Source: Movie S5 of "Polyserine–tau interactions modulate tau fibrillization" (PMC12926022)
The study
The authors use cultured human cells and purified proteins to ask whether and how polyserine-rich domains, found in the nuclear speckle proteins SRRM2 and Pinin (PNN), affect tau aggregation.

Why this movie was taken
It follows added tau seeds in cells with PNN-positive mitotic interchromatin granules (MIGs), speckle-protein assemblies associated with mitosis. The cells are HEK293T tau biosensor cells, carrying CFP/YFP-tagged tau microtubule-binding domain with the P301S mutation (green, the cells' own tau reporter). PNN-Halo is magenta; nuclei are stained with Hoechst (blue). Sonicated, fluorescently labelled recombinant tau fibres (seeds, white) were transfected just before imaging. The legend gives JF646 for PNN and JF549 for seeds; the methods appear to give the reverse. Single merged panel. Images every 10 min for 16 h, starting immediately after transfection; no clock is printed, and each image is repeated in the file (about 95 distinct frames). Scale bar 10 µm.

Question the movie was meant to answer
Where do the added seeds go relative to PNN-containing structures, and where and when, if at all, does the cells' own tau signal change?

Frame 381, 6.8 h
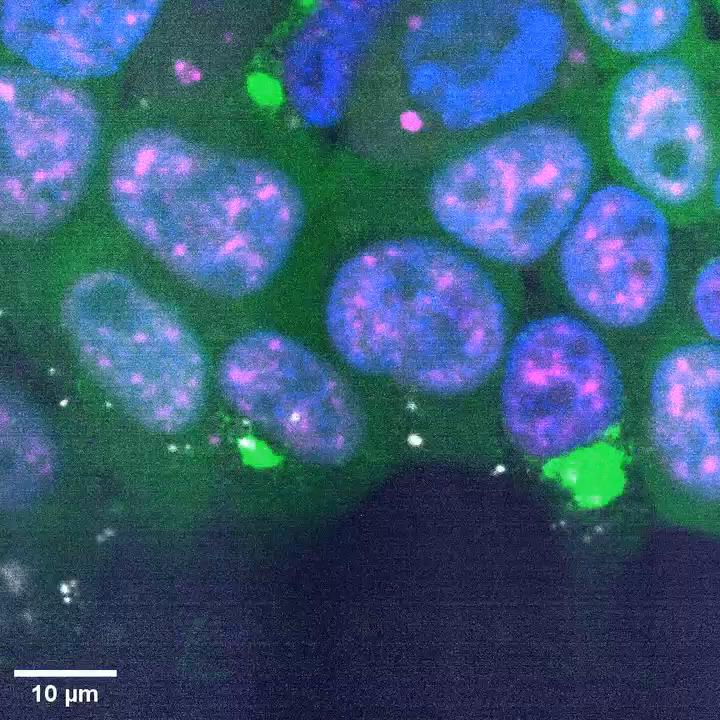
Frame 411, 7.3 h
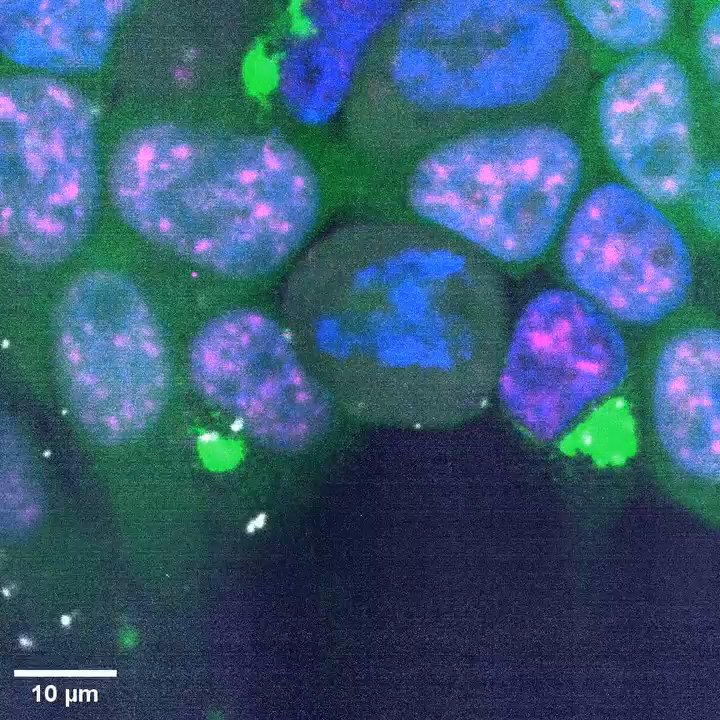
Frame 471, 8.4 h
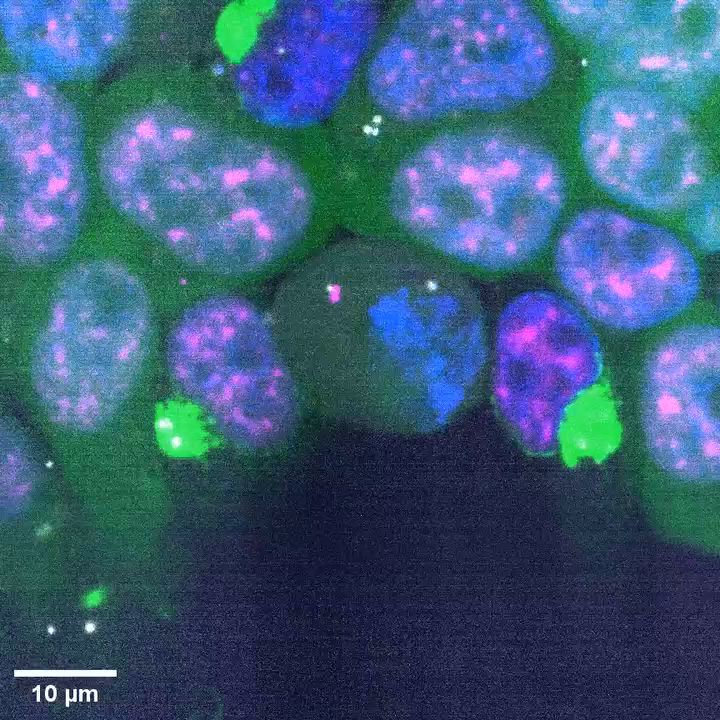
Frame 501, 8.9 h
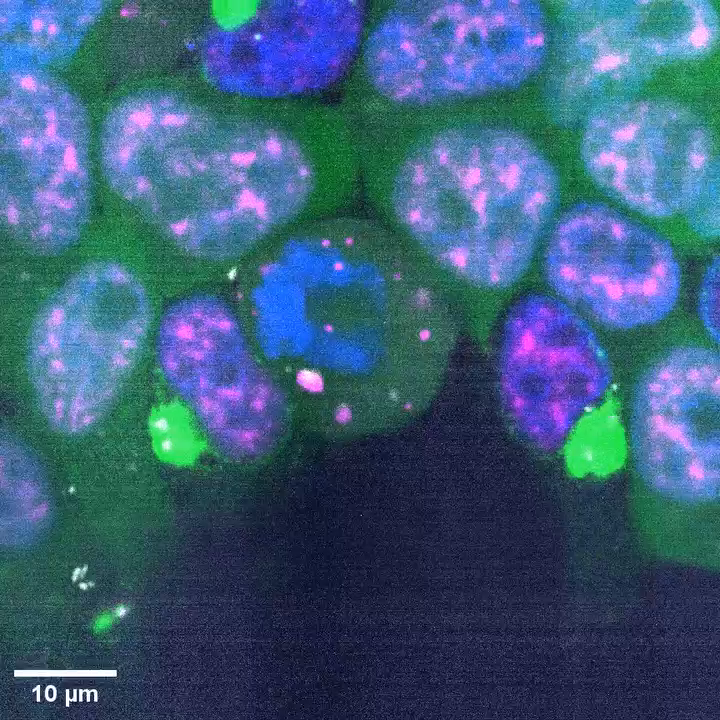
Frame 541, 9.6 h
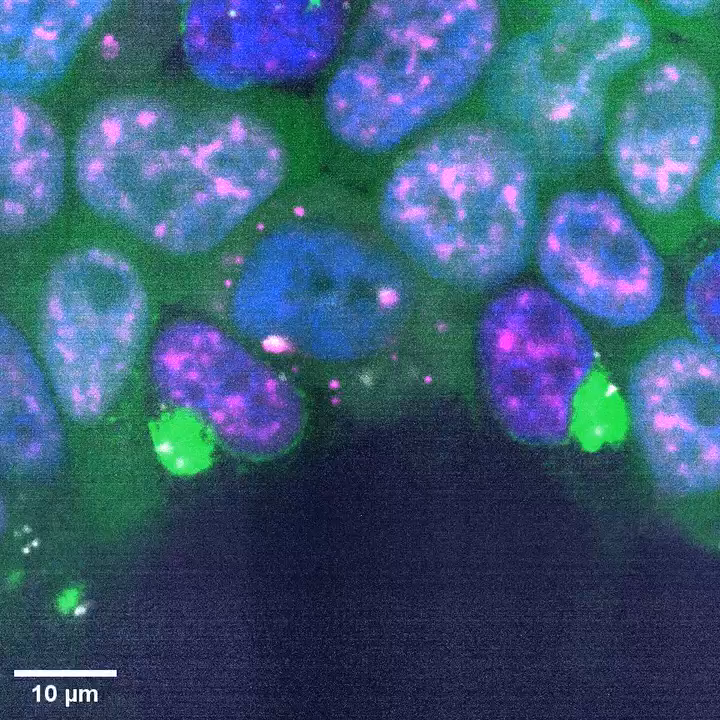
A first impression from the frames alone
In mitosis PNN seems to condense first at seeds, before free MIGs become common. Seen: at 8.0-8.5 h, about an hour after envelope breakdown, the few PNN bodies in view are mostly paired with seeds. Many seed-free granules appear only at 8.7-8.9 h, and the largest body contains seed. In the first mitotic cell, with no visible seed, large PNN granules appear only as chromatin decondenses. Inference: tau seeds might act as surfaces on which MIG material condenses, rather than only being captured by finished MIGs. Focus changes and two-cell sampling are major limits.

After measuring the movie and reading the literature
Speckle protein gathers at tau seeds mid-mitosis
In one dividing cell, the nuclear speckle protein Pinin was first seen attached to added tau seeds, 10 minutes before the first seed-free body and 40 minutes before many, but two other dividing cells show the opposite order.

During mitosis the nuclear envelope breaks down, speckle proteins such as Pinin (PNN) spread through the cell, and later they gather into granules called MIGs. The first reader noticed that in one dividing cell the earliest granules sit on tau seeds, and asked whether seeds start them.

The deciding tests (fast full volumes, non-tau particles, polyserine-deleted PNN) are not in these files. The available test, repetition, goes against a rule: of four mitoses with an informative seed, one shows seed-first order clearly, one partly and two show the opposite.

In the clear cell, after breakdown (frame 401) PNN is diffuse and in-focus seeds at 431 and 441 carry no PNN. At 451 a PNN body appears beside a seed. Over 451-481, six of seven body sightings touch a seed, or five of six if a doubtful one at the cell edge is dropped; over 491-511 only four of 31 do, as free bodies rise to 5, 10 and 12 per plane. These may be one or two objects seen repeatedly. A free spot exists by 461, so the strict lead is one frame; the lead over many free MIGs is about 40 min. A bare seed remains at 471. Bleed-through and fixed misregistration are excluded. The first paired body, 50 min after breakdown, is not unusually early: free MIGs appear 60 min after breakdown in the neighbouring cell and in one S6 cell, and 30 min in another.

In Movie S6 a seed in or over a dividing cell stays bare while free MIGs form. In S3's first mitosis free SRRM2 MIGs form first and seeds are caught later. S3's second mitosis gives partial support: most SRRM2 bodies touch pre-existing tau fibrils at metaphase, a stage without bodies in the preceding mitosis, but they could be leftover speckles.

The paper prints this same cell in Fig 1D, bare seed then PNN body, and describes seeds localising within MIGs. Fig S3A shows the reverse order. The 2023 PNAS paper (PMC9934293) describes tau growth at pre-existing MIGs and speckle proteins moving onto existing aggregates. What is left as new is the timing in one cell.

My judgement: the order is seen in this cell; PNN adhering to seeds is well supported and already known in kind. Whether the seed caused the body to form is untested, and early capture is at least as likely.

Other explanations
1. Capture of early, small or out-of-plane MIGs by seeds (about 50%). For: side-by-side geometry, 10-min gaps, a free spot at 461, capture seen in S3. Against: almost no free bodies in four consecutive planes although the chromatin view changes every frame.
2. Focus or sampling chance (about 15%). For: one plane, few bodies, perhaps the same object seen repeatedly. Against: free bodies go from 0-1 to 5, 10 and 12 per plane in three frames.
3. Undissolved speckle remnants held on seeds (about 10%). For: remnants at 301-311 and speckle-like bodies at S3 frame 211. Against: no PNN on in-focus seeds at 431-441.
4. Seed signal leaking into the PNN channel (under 3%). Against: zero PNN excess on an edge seed in the same frames and median R-G of 2.
5. A seed above or below the cell rather than inside: possible for the bare seeds here and in S6; unlikely for the body that stays with the cell and later gains tau signal (Fig 1D).

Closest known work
Nearest opened: PMC9934293 (passages). Same: cells, proteins; MIGs form after envelope breakdown; tau aggregates start at pre-existing MIGs or cytoplasmic speckles; SRRM2/PNN also move onto existing aggregates in 'nuclear collapse'. Differs: labelled seeds not tracked in the passages read, MIGs precede tau growth, collapse is not mitotic. Left as new: the timing of seed-attached PNN against free MIGs in one cell.
PMC12926022 (source, opened): Fig 1D prints the bare-to-paired step, Fig S3A the opposite order; polyserine assemblies bind seeds and decorate fibre surfaces in vitro.
PMC12934672 (passages opened): nuclear tau aggregates and mitosis; nothing on MIG onset at seeds in those passages.
Abstract openings only: PMC13524881 (oxidised tau and cytoplasmic speckles), PMC12661020 (surface wetting of alpha-synuclein condensates). Rai 2018 on mitotic condensate control was seen only as a reference.

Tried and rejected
Bleed-through: rejected. Fixed channel misregistration: rejected, offsets point in different directions. Repeated frames: only distinct images used. First spot-counting run returned no output; redone on crops. Automatic counts for the S3 second mitosis break up tau fibres (naked-seed counts 3-11; three free bodies at 241-251), so only the visual contrast is used. S4 mitosis: the seed-like spot is too pale in that movie's colours to separate seed from SRRM2. S6 mitoses at 401-541 and 791-831: free MIGs without an informative seed. S6 mitosis at 141-291: free spots at 201, seed-like white cores from 211; free first if anything, but too close in time to count.

